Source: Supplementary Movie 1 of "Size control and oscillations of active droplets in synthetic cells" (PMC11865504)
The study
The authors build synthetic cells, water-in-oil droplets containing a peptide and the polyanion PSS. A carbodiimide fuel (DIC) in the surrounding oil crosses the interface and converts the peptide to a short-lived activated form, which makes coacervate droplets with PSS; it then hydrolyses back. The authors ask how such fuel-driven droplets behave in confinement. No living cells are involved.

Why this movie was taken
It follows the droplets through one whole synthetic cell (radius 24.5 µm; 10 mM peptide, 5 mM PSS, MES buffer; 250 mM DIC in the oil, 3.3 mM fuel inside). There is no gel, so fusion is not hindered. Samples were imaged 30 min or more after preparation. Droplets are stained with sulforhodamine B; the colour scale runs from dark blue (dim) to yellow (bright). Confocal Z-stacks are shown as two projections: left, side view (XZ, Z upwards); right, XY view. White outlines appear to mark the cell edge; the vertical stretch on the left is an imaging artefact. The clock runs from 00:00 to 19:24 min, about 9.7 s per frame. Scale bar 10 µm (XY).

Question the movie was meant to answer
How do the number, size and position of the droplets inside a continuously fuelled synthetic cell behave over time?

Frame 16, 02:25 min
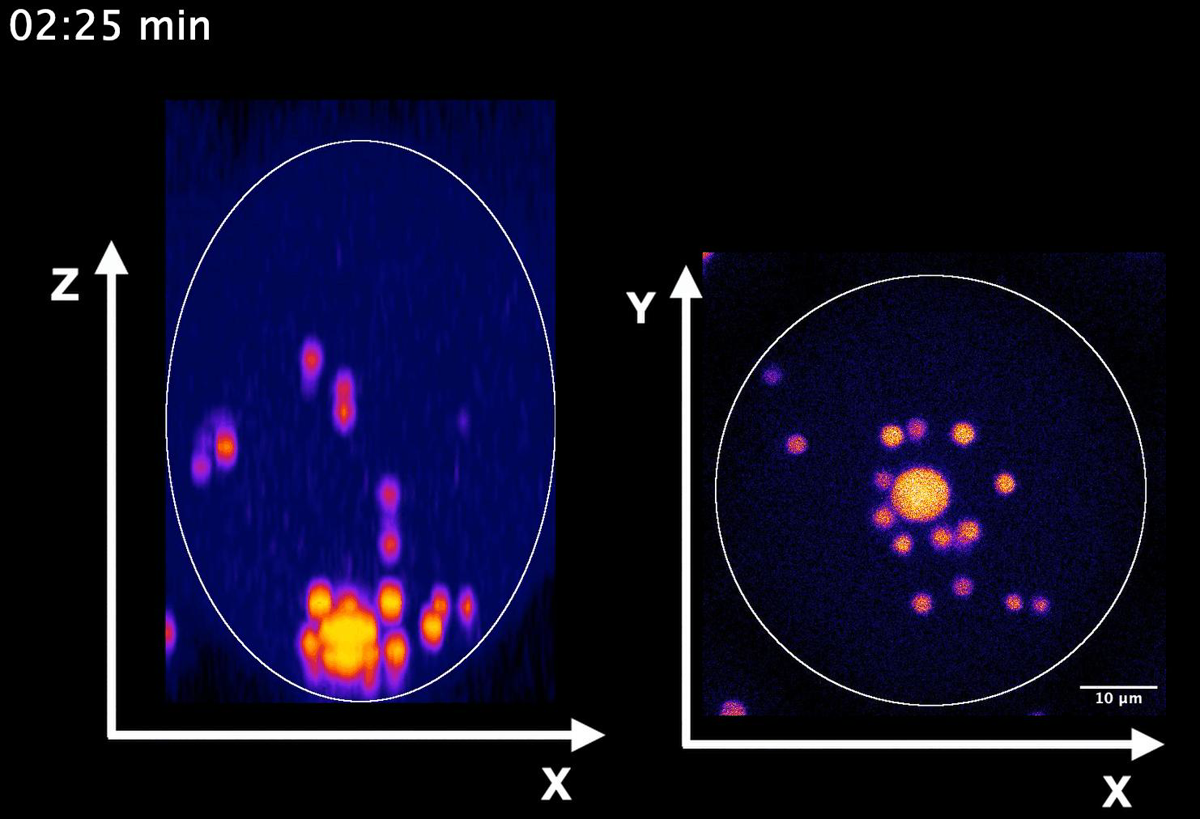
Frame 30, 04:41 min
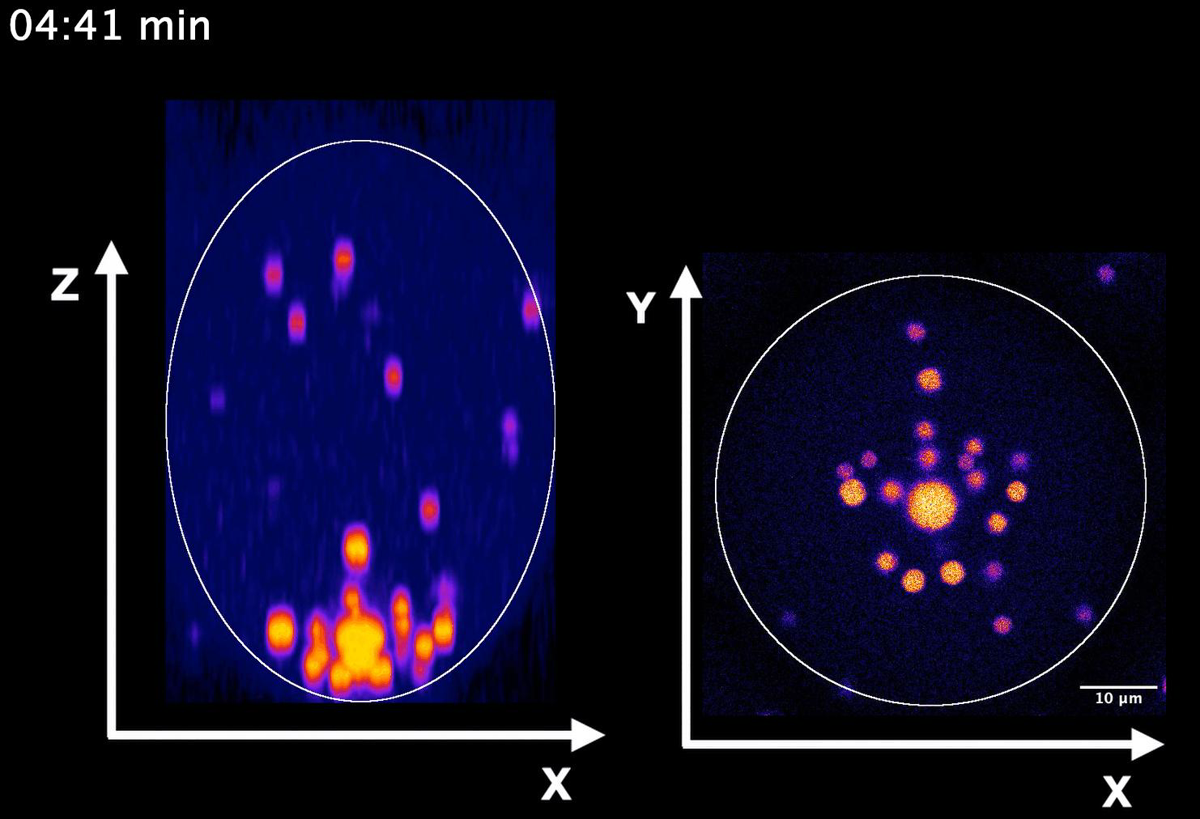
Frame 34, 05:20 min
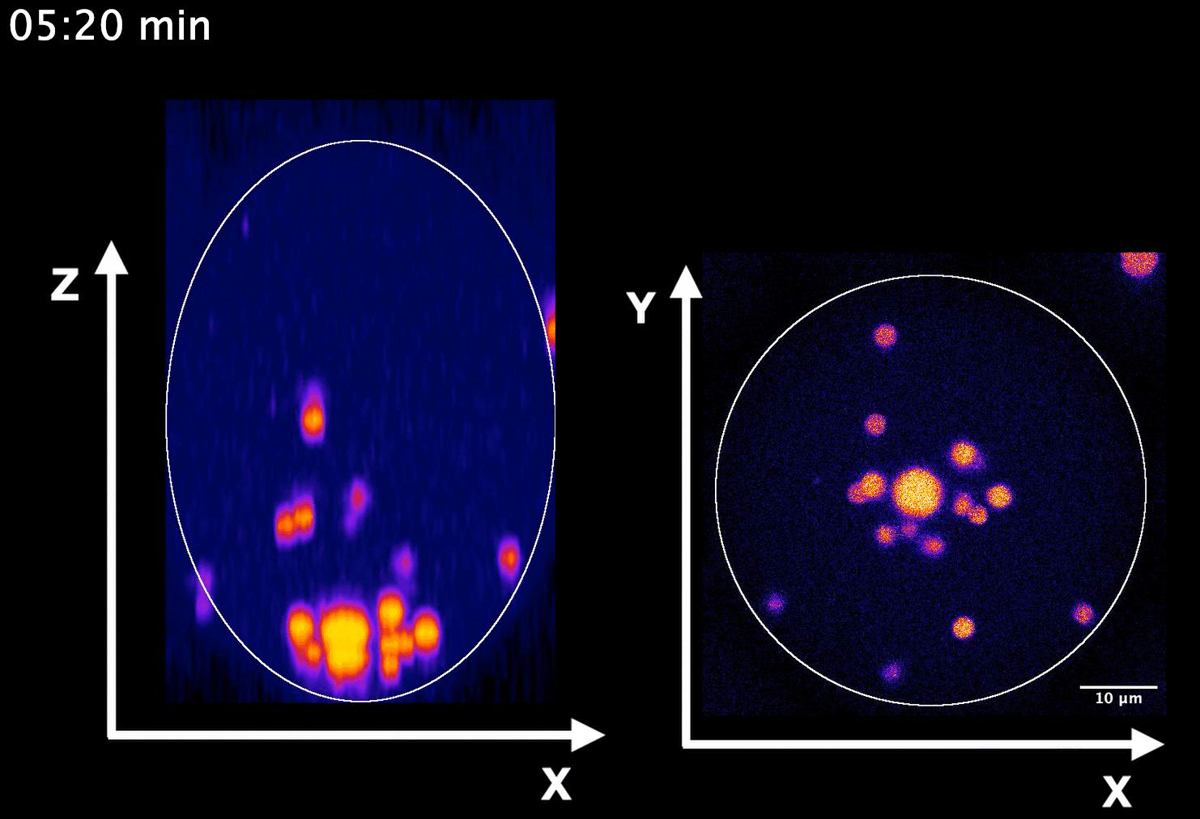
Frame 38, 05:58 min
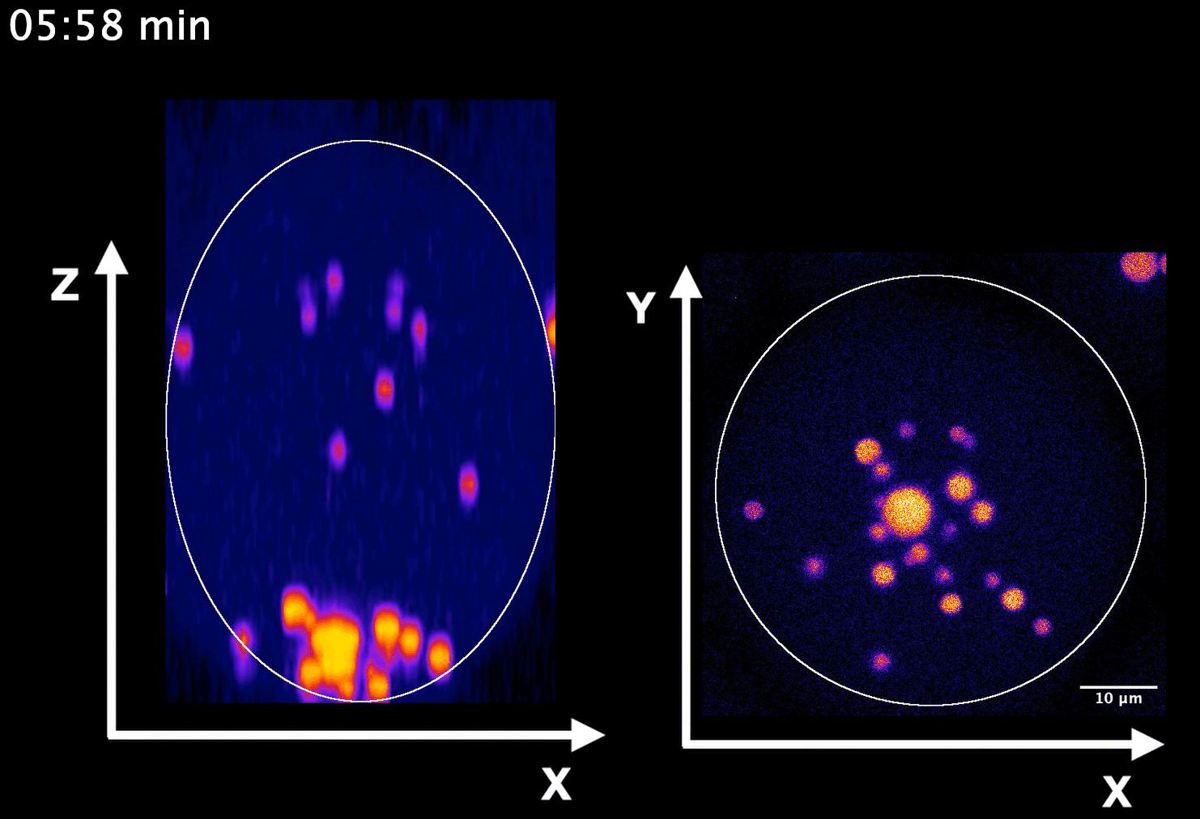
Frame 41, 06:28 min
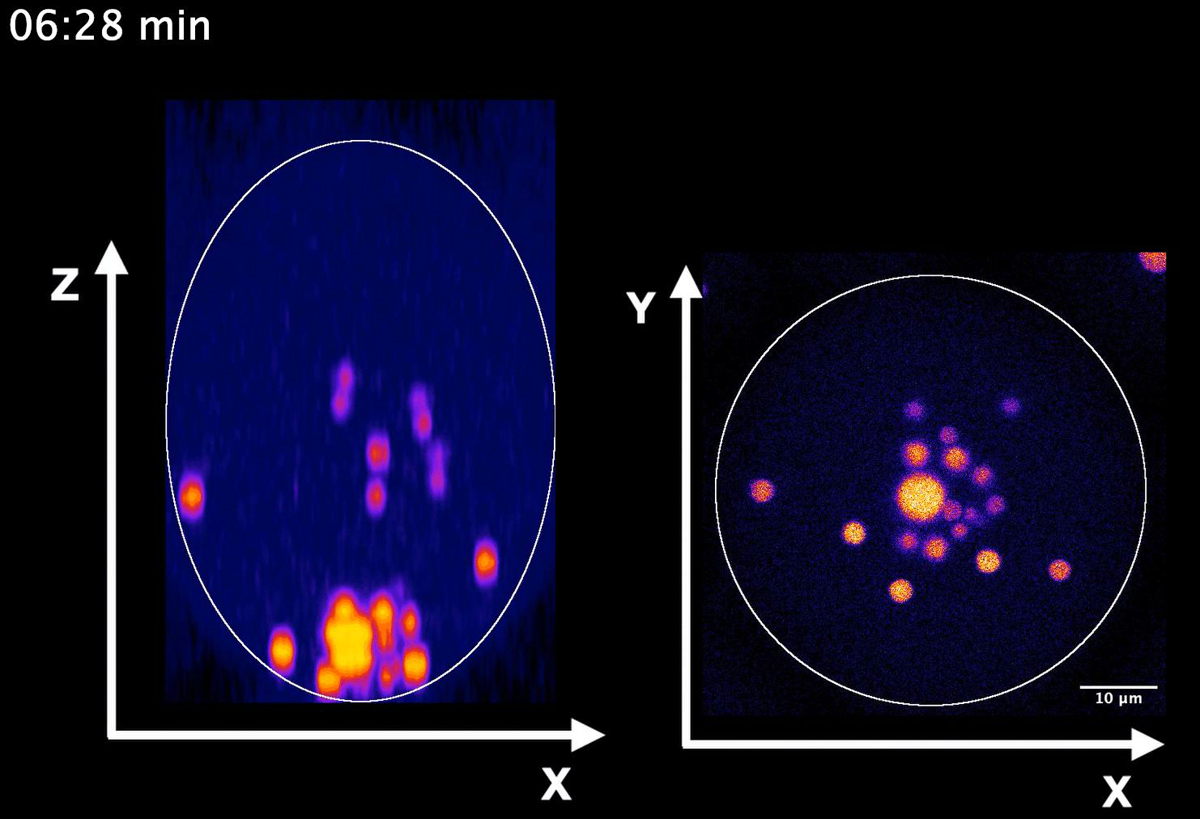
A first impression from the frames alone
Droplets form in repeated discrete waves under constant fuelling. Seen: the upper third fills with small dim droplets, empties as they sink, stays nearly empty, then refills. The notes log 14 onsets from 01:27 to 17:56, spaced 58-107 s (mean about 76 s), usually after the previous cohort has passed mid-height. Established: a steady fuel supply with fast hydrolysis should by itself give a steady state, and nucleation needs a supersaturation threshold. Inference: existing droplets act as local sinks for activated peptide; when they settle, activated peptide in the upper cell climbs past the threshold and a new burst nucleates. The sequence build-up, burst, depletion, settling would be a relaxation oscillator made from a non-oscillating reaction plus gravity. One cell has no unfuelled or gel control, and the dye does not report activated peptide.

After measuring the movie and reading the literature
Droplet waves are the paper's reported oscillation
Inside a steadily fuelled artificial cell, droplets form near the top in bursts about 75 seconds apart and sink; this is real, but it is exactly the oscillation the source paper was written to report.

Limits first. Cause cannot be tested in these movies: activated peptide is invisible, and there is no density-matched or inverted sample. One clause of the observation also failed: the previous cohort has usually not cleared mid-height when the next wave starts; only 2 of 14 troughs have one or no droplet just above the middle.

The main observation holds. In one cell at 3.3 mM fuel, droplets appear high up in 15 waves, mean spacing 75 s, and sink. The upper third is empty at 13 of 14 troughs. The autocorrelation has a trough at 39 s and a peak at 78 s, and the middle of the cell fills about three frames after the top. Giving tracked droplets random birth times with their own residence times never matched this, 0 of 5000. Brightness is steady and no frames repeat.

In Movie 5, at lower fuel, single droplets are born near the top six times. In the Movie 3 gel droplet number stays nearly steady, though that is a bulk layer and not a cell.

None of this is new. The source paper's title, abstract and Movie 1 legend report the oscillation. Fig. 2 and Supp. Fig. 2 plot it, and Fig. 5 maps its period over fuel and cell size. Passive droplets do not oscillate and traces of agarose slow the rhythm. The reader's mechanism of threshold, local depletion and settling is in the text. The paper adds shrinkage of large fused droplets, said to feed the next births. Both accounts infer the peptide gradient, so I call the interpretation partly supported.

One side measurement deserves a note. In Movie 5 the bottom droplet loses volume faster in 6 of 6 intervals with a newcomer than in any of 7 without. This suggests competition for a shared supply, nearer the reader's sinks. But it was found after the fact in one cell; the droplet was already shrinking before 6 of 6 births, the steepening at birth is negligible in one cycle, and Movie 1 leans, without significance, towards shrinkage coming first (p=0.10). The authors' order of events therefore stands as an equal rival, and Supp. Fig. 15A already shows the data.

Nearest other paper opened, PMC9400878, uses the same peptide and polyanion with one batch of fuel; no repeated waves in the passages read.

Verdict: a real, well-read observation that is the paper's headline result; low novelty.

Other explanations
(1) Random births with a common settling time: rejected, 0 of 5000. (2) Focus, bleaching, display or splicing artefact: under 2%; flat background, no duplicates, droplets followed downward. (3) Authors' form, efflux from large bottom droplets feeds births. For: fuel, size and viscosity dependence; in Movie 5 the bottom droplet is already shrinking in the 5 frames before 6 of 6 births, and in Movie 1 volume change leads the upper count by about one frame, though weakly (r=-0.32, p=0.10). Against it as the whole story: most volume loss in Movie 5 follows birth. About 50%. (4) Mutual sinks sharing one pool, nearer the reader: about 50% as dominant driver; not exclusive of (3). (5) Internal flow carrying droplets: about 5%; they start dim at the top and brighten as they fall; no tracers. (6) Pulsed fuel entry or temperature: about 3%; period depends on cell size and viscosity.

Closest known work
PMC11865504 (opened; source paper): same movie, same waves, nearly the same mechanism plus active size control. Nothing is left as new in the reader's observation. PMC9400878 (opened at passages): same peptide and PSS in microfluidic droplets with batch EDC fuel; nucleation, settling and fusion, but one fuel pulse and no repeated waves in the passages read. PMC8217494 (not opened; abstract opening only): active coacervates that resist ripening. Five searches showed no other such oscillation.

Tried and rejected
Script failed on a missing module. The first Movie 5 size trace measured the drawn outline (constant about 2435 px) and was discarded, then redone. Touching droplets excluded by shape. Random-arrival null rejected. 'Refill after mid-height passage' tested and not supported. Movie 1 bottom-droplet test inconclusive: minimum r=-0.32 with volume change leading by one frame, circular-shift p=0.10. Seven-frame window unusable in 2 of 6 births. Movie 2 object counts fall then rise, not interpreted because merging droplets break the segmentation.

